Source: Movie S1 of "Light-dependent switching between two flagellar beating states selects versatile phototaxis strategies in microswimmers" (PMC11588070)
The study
The authors combine imaging of Euglena gracilis, a single-celled swimmer with one main beating flagellum at its front, with biophysical modelling. They ask how light of different intensities affects its swimming and steering.

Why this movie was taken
It is part of the basic description of how a population of freely swimming cells behaves under a strong directional light. Cells come from a commercial culture; no genetic change or fluorescent marker is described. Imaging is bright field, so there are no colour reporters. Cells are ellipsoidal, about 50 µm long and 10 µm wide, and roll around their long axis as they swim. White light is applied from the side of the chamber (text gives above 2,000 lx), with background light from below (about 100 lx). Single panel; the label and arrow at the top mark the light stimulus, with the arrow pointing down the frame. Played at real time; no clock is printed, and whether the stimulus is on from the first frame is not stated. Scale bar 100 µm.

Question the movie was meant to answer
How, if at all, do the cells' swimming directions, paths and distribution relate to the direction of the light?

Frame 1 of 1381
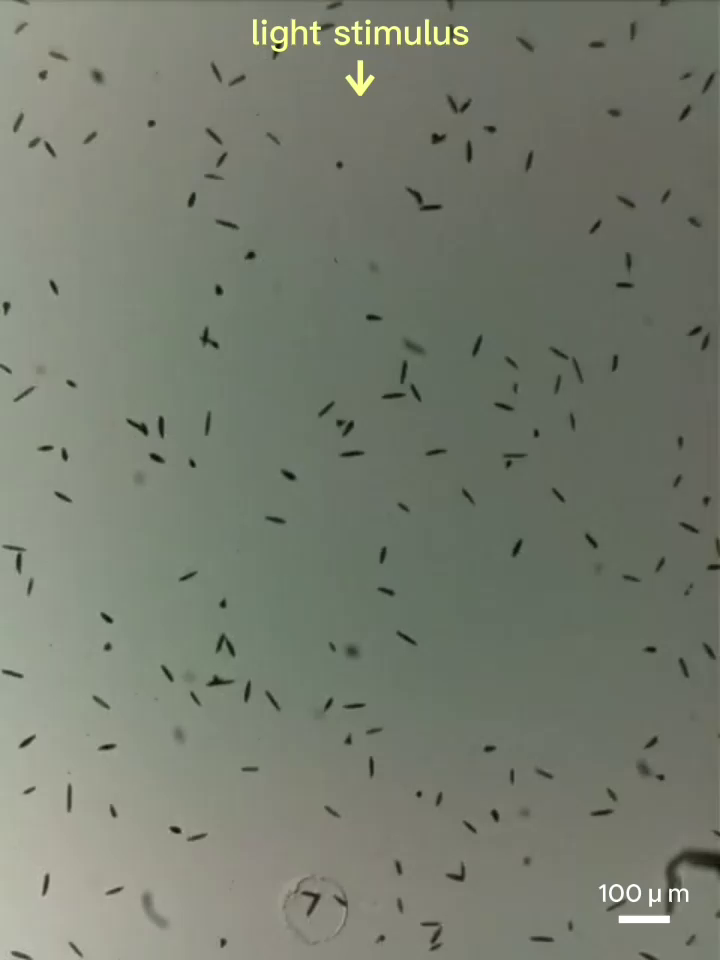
Each dark spindle is a single *Euglena gracilis* cell, darkened in bright field largely by its pigmented chloroplasts and pulled along by one beating flagellum that is too fine to see here. From other work, a photoreceptor near the flagellar base, containing light-activated adenylyl cyclases that make cAMP, senses light beside a pigmented eyespot [PMC8911436, PMC10069888]. As the cell rolls, the eyespot and cell body shade this receptor periodically, so light from the side becomes a signal pulsing once per turn. Changes in flagellar beating timed to that pulse can steer the cell toward weak light, away from strong light, or sideways to it. The experiment asks which of these, if any, a population shows under strong directional light.

At this moment the population shows no common orientation: extended cells lie along the light axis about as often as across it, and some 170 cells are split evenly between the lit and far halves. Most are extended, the swimming shape; the short, dot-like ones are probably tilted end-on or rounded up, and blurred ones lie at other depths. All appear as plain silhouettes, as expected if only the light from below is on. This fits an unstimulated population, whatever the label suggests. A still image cannot separate front from rear, or show speed, so body axis alone does not reveal swimming direction.

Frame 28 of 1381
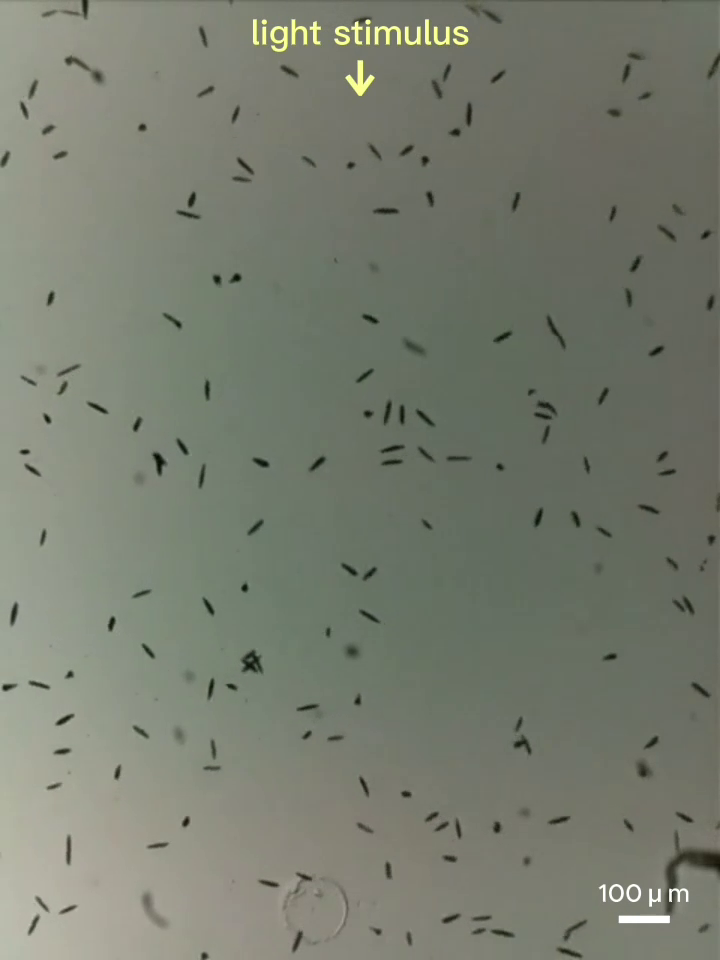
The cells are swimming, but in no shared direction: motion now gives headings the still could not. Some run straight away from the light source, one covering about two body lengths, while another near the lit side runs straight toward it and others cross the axis. Among the runners that can be tracked, about 28 head away, 24 toward and 69 crosswise, which is what random headings would give. The background is steady over this interval and cells stay silhouetted, so this is probably how the population swims before the side light acts.

Alongside these runners, several cells turn more than they travel. One left of centre swings repeatedly through different orientations almost on the spot, and another reorients sharply while shifting less than a body length. In these cells the flagellum is probably generating more turning torque than forward thrust. From other work, a light increase makes *Euglena* turn on the spot, but no light increase is visible here, so spontaneous turning or contact with the chamber wall explains this better. The tangle of crossed cells is probably intersecting paths, as its members approached separately.

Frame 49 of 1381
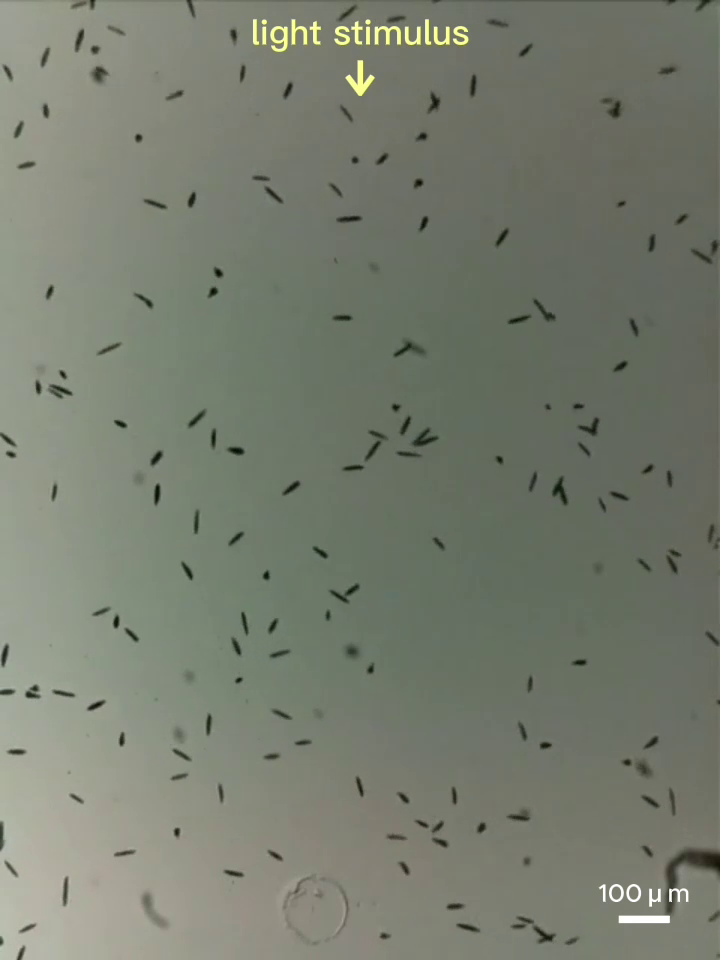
The cells are still swimming as individuals, with no common response to the light axis: tracked runners split about 30 away, 33 toward and 72 crosswise, again close to random. Left of centre, one cell runs almost straight away from the light source for nearly two body lengths, while a neighbour covers a similar distance obliquely toward it. Both hold their body axis along their path, so the flagellum is giving net forward thrust and neither is steering measurably.

A short cell close to them does the opposite: its axis passes steadily from along the light axis, through crosswise, and back along it, about half a turn with almost no displacement. One continuous turn points to sustained turning torque rather than random jostling. No brightening of the scene accompanies it, so spontaneous turning or wall contact is more likely than a response to the side light.

The tangle has now come apart into about four separate cells, supporting crossing paths over adhesion. The touching pair of short cells has also parted. Cells still occupy the whole field evenly, so this serves as the baseline against which any light response can be judged.

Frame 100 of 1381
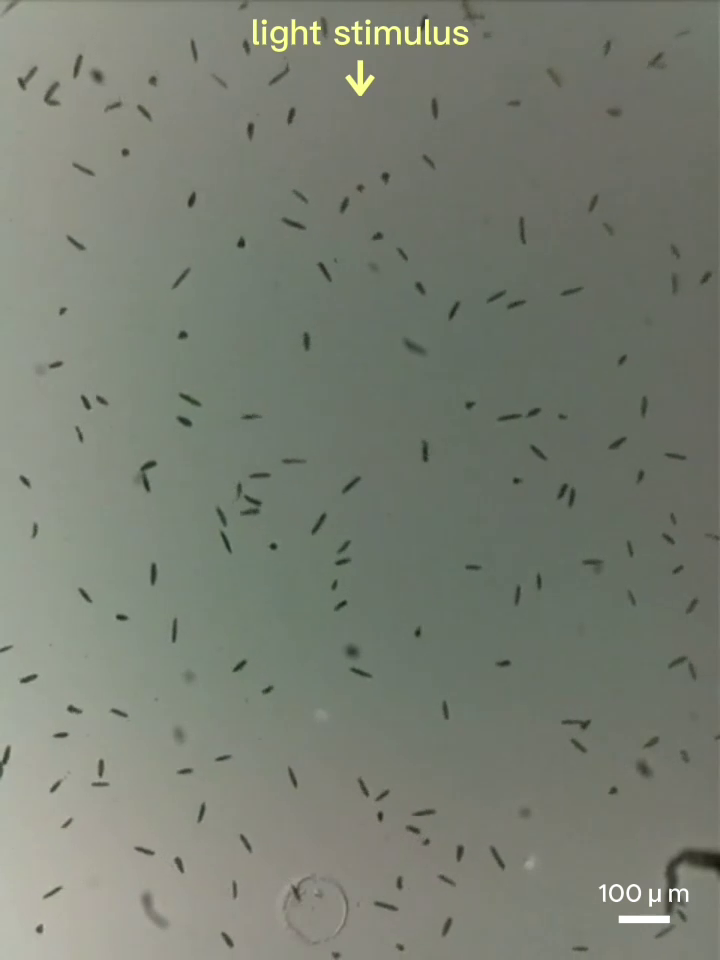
The side light comes on at the very start of this interval, and the population begins to respond. Between frames 49 and 52 cells pale abruptly and two out-of-focus specks switch from dark to bright, as particles do when lit from the side, while the cells move on without a break. Cells that were heading toward the light are affected first: within about 25 frames fewer than half still run that way, the others having slowed or swung sideways, whereas most cells already heading away keep their course. Before the light, about three quarters of light-bound runners kept their heading over a similar time. Change that depends on heading is what roll-timed steering or a light-triggered switch to turning would produce.

Over the whole interval, tracked runners split about 36 away, 14 toward and 53 crosswise, the first departure from random, in both halves. The response is gradual and incomplete. Left of centre, one cell continues obliquely toward the light for about four body lengths and only curls round at the end, while another runs about four straight away and passes it without turning. Some short cells still stay nearly in place, one probably tilting through depth as well as turning. Cells remain spread over the field.

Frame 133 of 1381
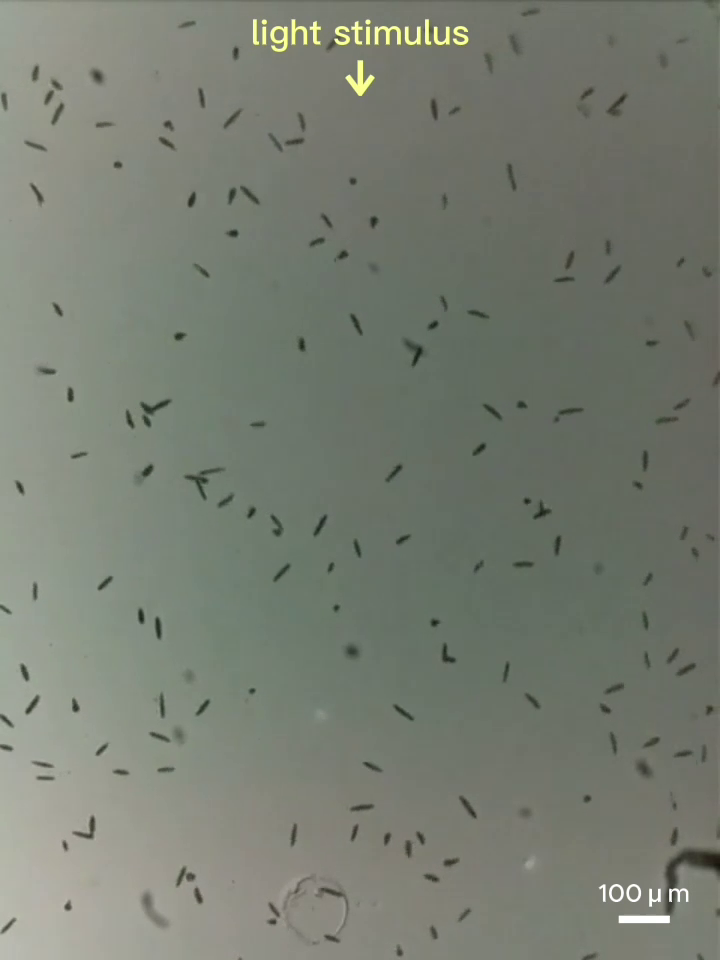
The population is now biased away from the light, not just in one neighbourhood. Tracked runners split about 47 away, 10 toward and 53 crosswise, and the excess appears in both the lit and the far half. Since the side light came on only some 50 to 80 frames ago and headings were random before it, a developing negative phototaxis is the best reading. It is incomplete: near the lit side a cell still swims straight toward the light for about two body lengths.

The runners give indirect evidence of rolling. One travels about three body lengths away from the light on a nearly straight path while its axis rocks about that path, and an oblique runner rocks similarly. A tilted body turning about its path would look like this, and it is the motion that would pulse the light on the receptor.

Other cells now turn more. One moves obliquely toward the light, swings its axis through to crosswise, then travels crosswise and tilts lightward again; such a turn need not point the right way. Across the population, body axes swing faster from frame to frame than before the light, so turning as well as heading is changing. Cells still fill the field, without clear accumulation.

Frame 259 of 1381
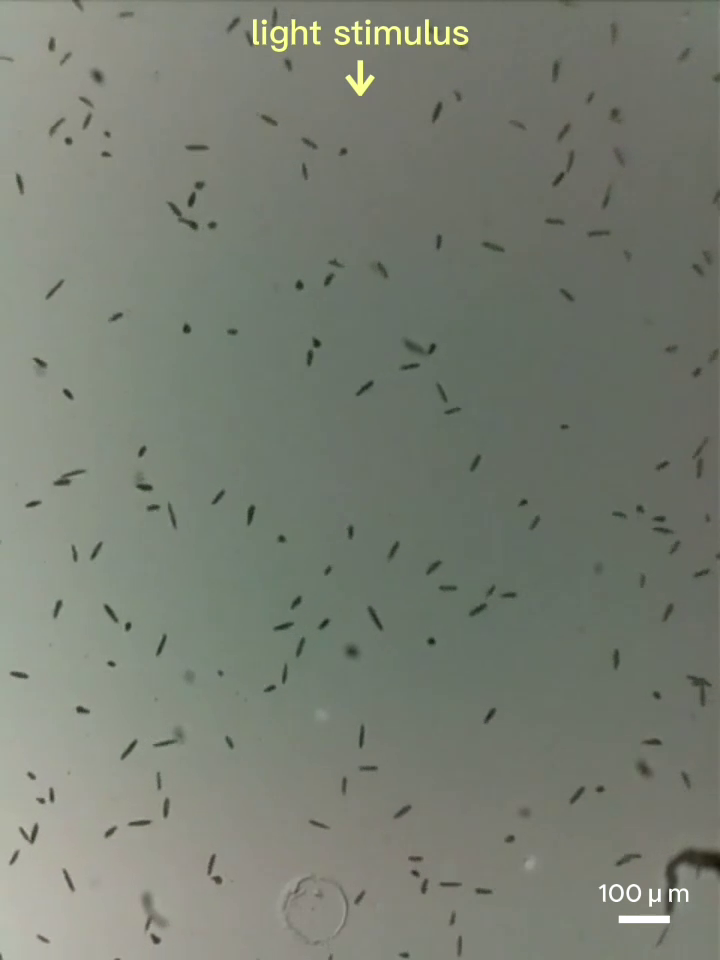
The population has split its response to the light: many cells stop travelling and turn, and those that still run go mostly away. More than a third of tracked cells now make little headway, about twice the share in the previous interval, and body axes swing at least twice as fast as before the light. From other work, strong blue light makes *Euglena* change from straight swimming to rotation on the spot [PMC5325543]; here the change builds over some 200 frames and spares many cells. Among runners, about 51 head away, 8 toward and 28 crosswise.

Two cells that began side by side and parallel in the far half show the split best: one swims straight away for about seven body lengths, while the other stays within about a body length, its axis passing through oblique, crosswise and upright views. They receive nearly the same light, so differing sensitivity, adaptation or wall contact probably decides whether the flagellum's beating gives travel or turning.

Exceptions remain. An oblique runner covers about nine body lengths, midway between away and sideways, with no visible bend, although its receptor could be shaded once per roll. A crosswise swimmer keeps its course as its axis rocks, consistent with rolling. A small cluster of short, slow cells persists in the lit half.

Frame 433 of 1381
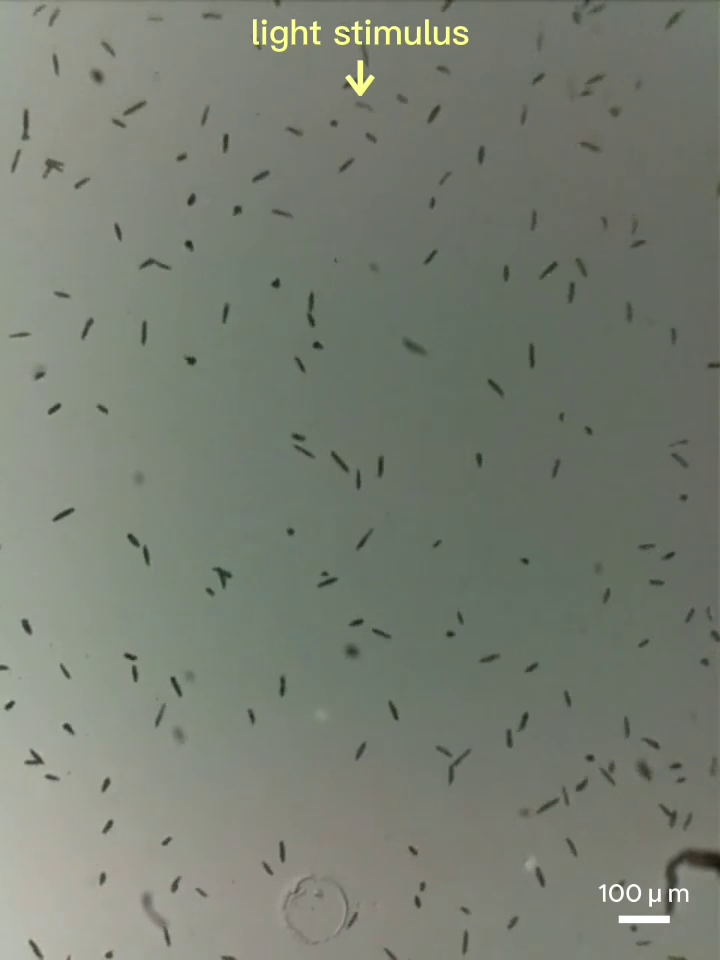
Turning cells are now at their most common, while the cells that travel go almost only away from the light: tracked runners split about 67 away, 2 toward and 17 crosswise. Well over a third of tracked cells make little headway, and axes swing two to three times as fast as before the light. In the far half, one cell keeps turning while drifting less than a body length: its axis goes from crosswise to near the light axis and, after several seconds, back to crosswise. Its flagellum is evidently active, so it is not paralysed; either the beat gives mainly turning torque, or part of the cell is held at the wall. A dot-like cell nearby stays put and short, better explained by rounding up or an end-on pose than by brief tilting.

Another cell, probably the same individual throughout, swims about eight body lengths away from the light, its axis rocking to both sides of its path, as a rolling body would.

The lit-half cluster has loosened into separate short cells, so lasting adhesion is unlikely. The lit half gains cells, from about 78 to 89, although crossings of the midline run strongly away from the light; swimmers entering from beyond the lit edge must be replacing those that leave, so even density hides a net movement.

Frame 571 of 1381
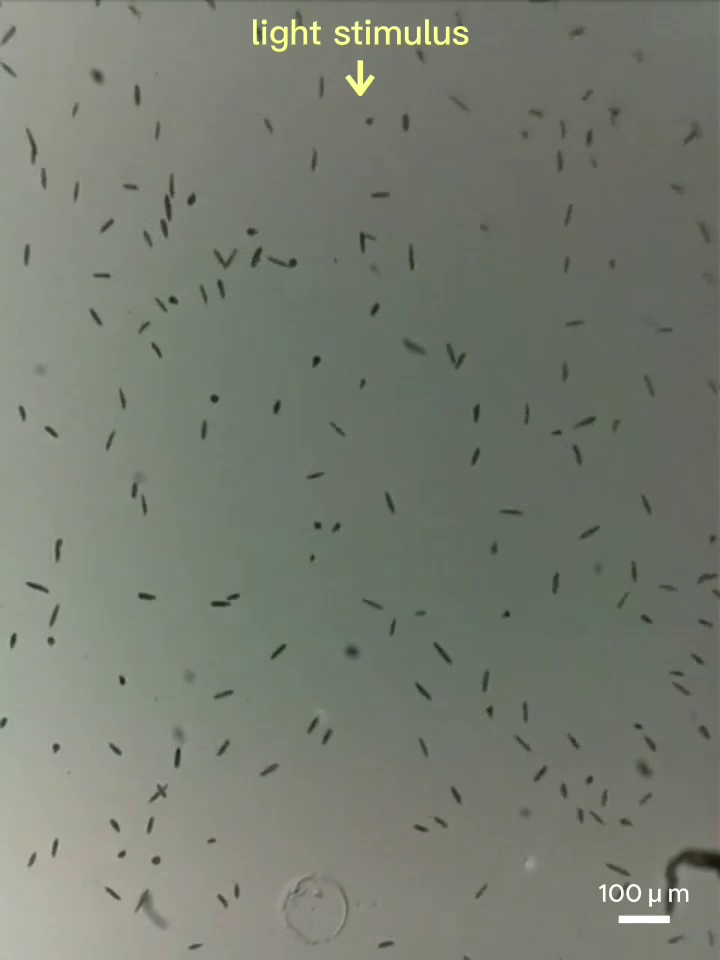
The population is moving from turning back to travel, and the travel is strongly away from the light. The share of tracked cells making little headway falls from well over a third to under a quarter, and runners split about 95 away, 2 toward and 17 crosswise, in both halves. Recovery of forward thrust while the light stays on suggests adaptation, or turning that ends once cells face away; the movie cannot separate these.

Turning persists in some cells. In the far half, three neighbouring cells keep changing orientation throughout the interval while moving no more than about a body length. Their outlines pass through oblique and crosswise views and end short or dot-like. Changing tilt explains this well, though rounding up could contribute. Several short cells in the lit half also barely move. From other work, strong light can hold *Euglena* in on-the-spot rotation [PMC5325543], though wall contact remains possible for individuals.

Close by, two cells run one behind the other away from the light for about three body lengths, then swim side by side. A slow cell nearby curves for about two body lengths, an intermediate case. Extended cells now lie near the light axis about three times as often as across it. Cells still fill both halves.

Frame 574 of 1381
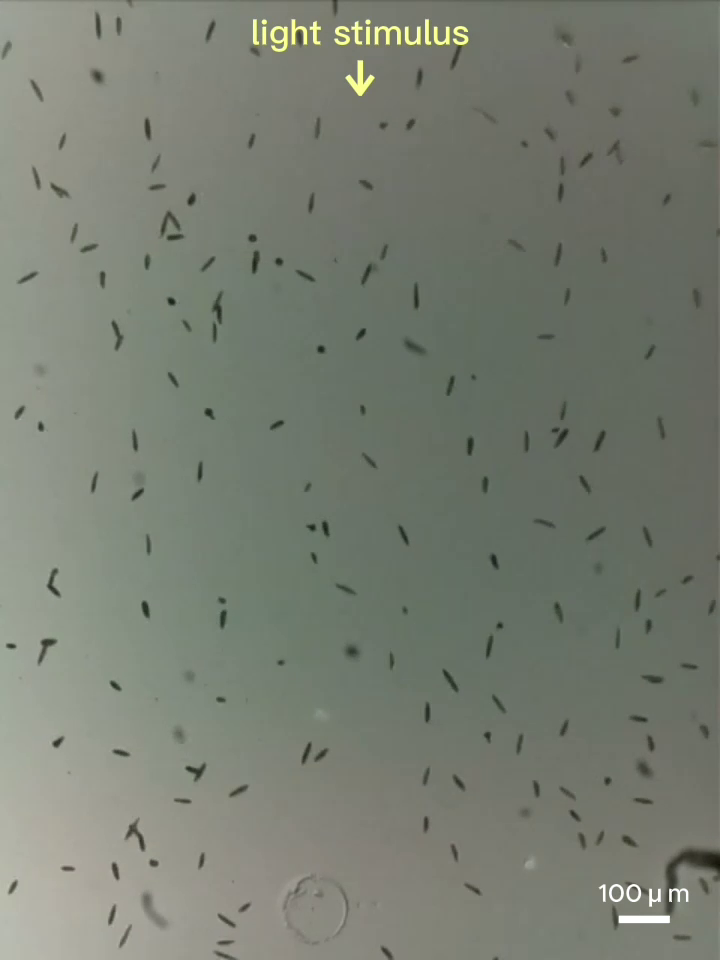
The away-from-light bias carries on across a short break in the footage. In both halves, more than ten extended cells aligned with the light axis can be matched to a cell of similar tilt about one to two body lengths farther from the light, while others lie crosswise or oblique and the lit half has not emptied.

These steps are too large for three frames of real-time swimming. Carrying the runners forward at the speeds they had just before the break brings them onto cells best after about 18 frames' worth of travel, so roughly 15 frames are probably missing here. The match also means that they kept their headings and pace across the gap, as cells already aligned with the light would.

Slow, short cells persist near their earlier positions. In the central trio, one previously short cell now looks longer, favouring changing tilt over fixed rounding up. The travelling cells and those turning locally therefore both persist under the same light, but this jump alone cannot show what keeps them different.

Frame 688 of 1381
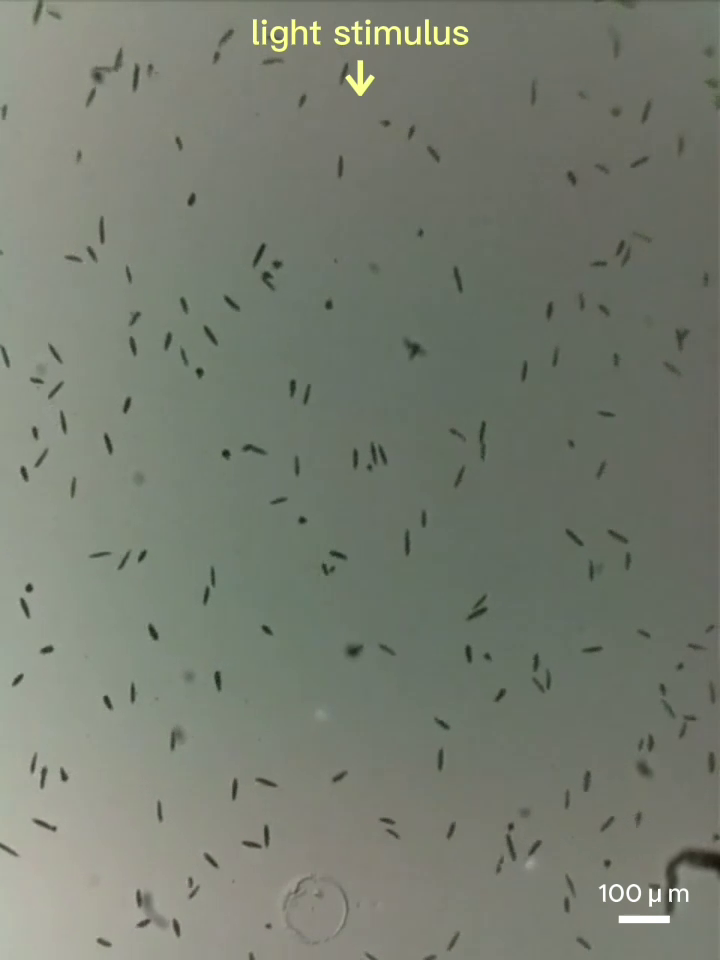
The population now travels mostly away from the light, with fewer cells turning in place than earlier under it. Tracked runners split about 94 away, 2 toward and 14 crosswise. In the far half, at least four cells swim almost straight away, one for about ten body lengths at steady pace. That pace also makes the preceding jump too large for three frames, so time was probably missing there.

Bias is not uniform steering: among these runners, another cell swims crosswise to the light for over six body lengths without bending. Its receptor could be shaded at each roll, so any correction must be weak.

Two cells meanwhile alternate between crosswise, oblique and upright views within about a body length. One runner passes over one of them and keeps its course. Neighbours under similar light therefore behave differently; differing sensitivity or adaptation might explain it, but wall contact remains possible. The lit half holds as many cells as the far half, about 90 each, even though crossings of the midline run 17 to 2 away from the light, so entering cells must still be replacing those that leave.

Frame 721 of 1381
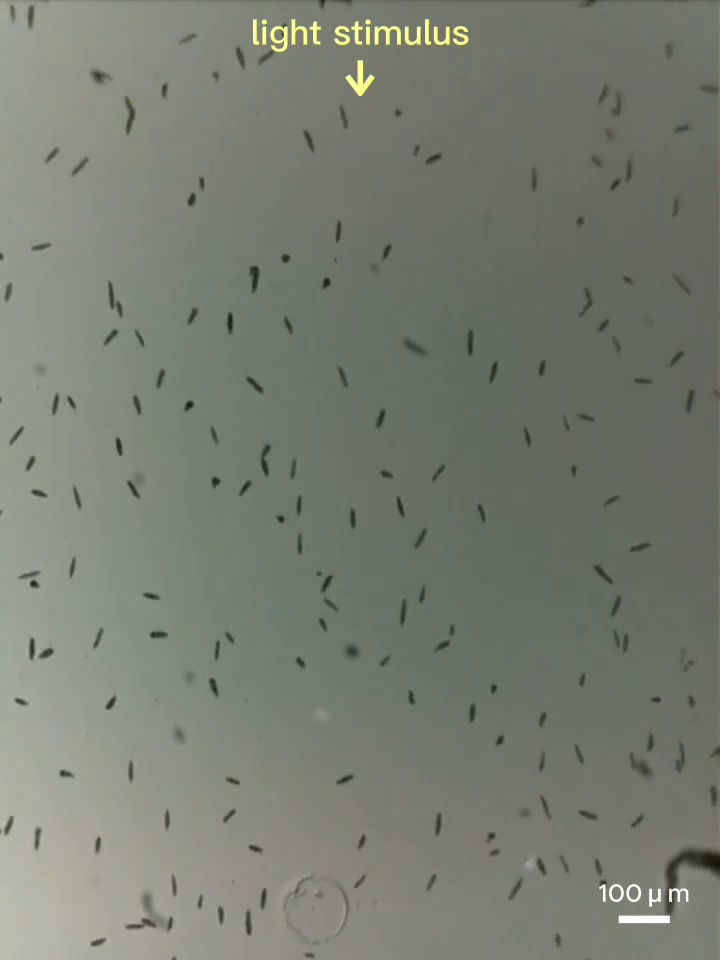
The away-from-light bias continues, and it looks like active swimming rather than cells being carried by flow. In the far half, several runners cover about three body lengths straight away from the light with their bodies along their paths, while slower cells between them shift about one. A bulk current would displace neighbours more equally, though wall-held cells could resist it.

The bias still does not require every cell to align with the light. One oblique runner keeps its slant for nearly three body lengths, and a crosswise swimmer goes about as far while edging only slightly away. Any correction driven by pulsed receptor shading must be weak or slow in these cells.

A turning cell rotates from crosswise to upright within about a body length as a runner passes over it undeflected. Another cell moves away slowly while its axis swings widely to both sides, so probably its flagellum combines modest thrust with strong turning. Travelling and turning may therefore be ends of a continuum. The lit half remains occupied.

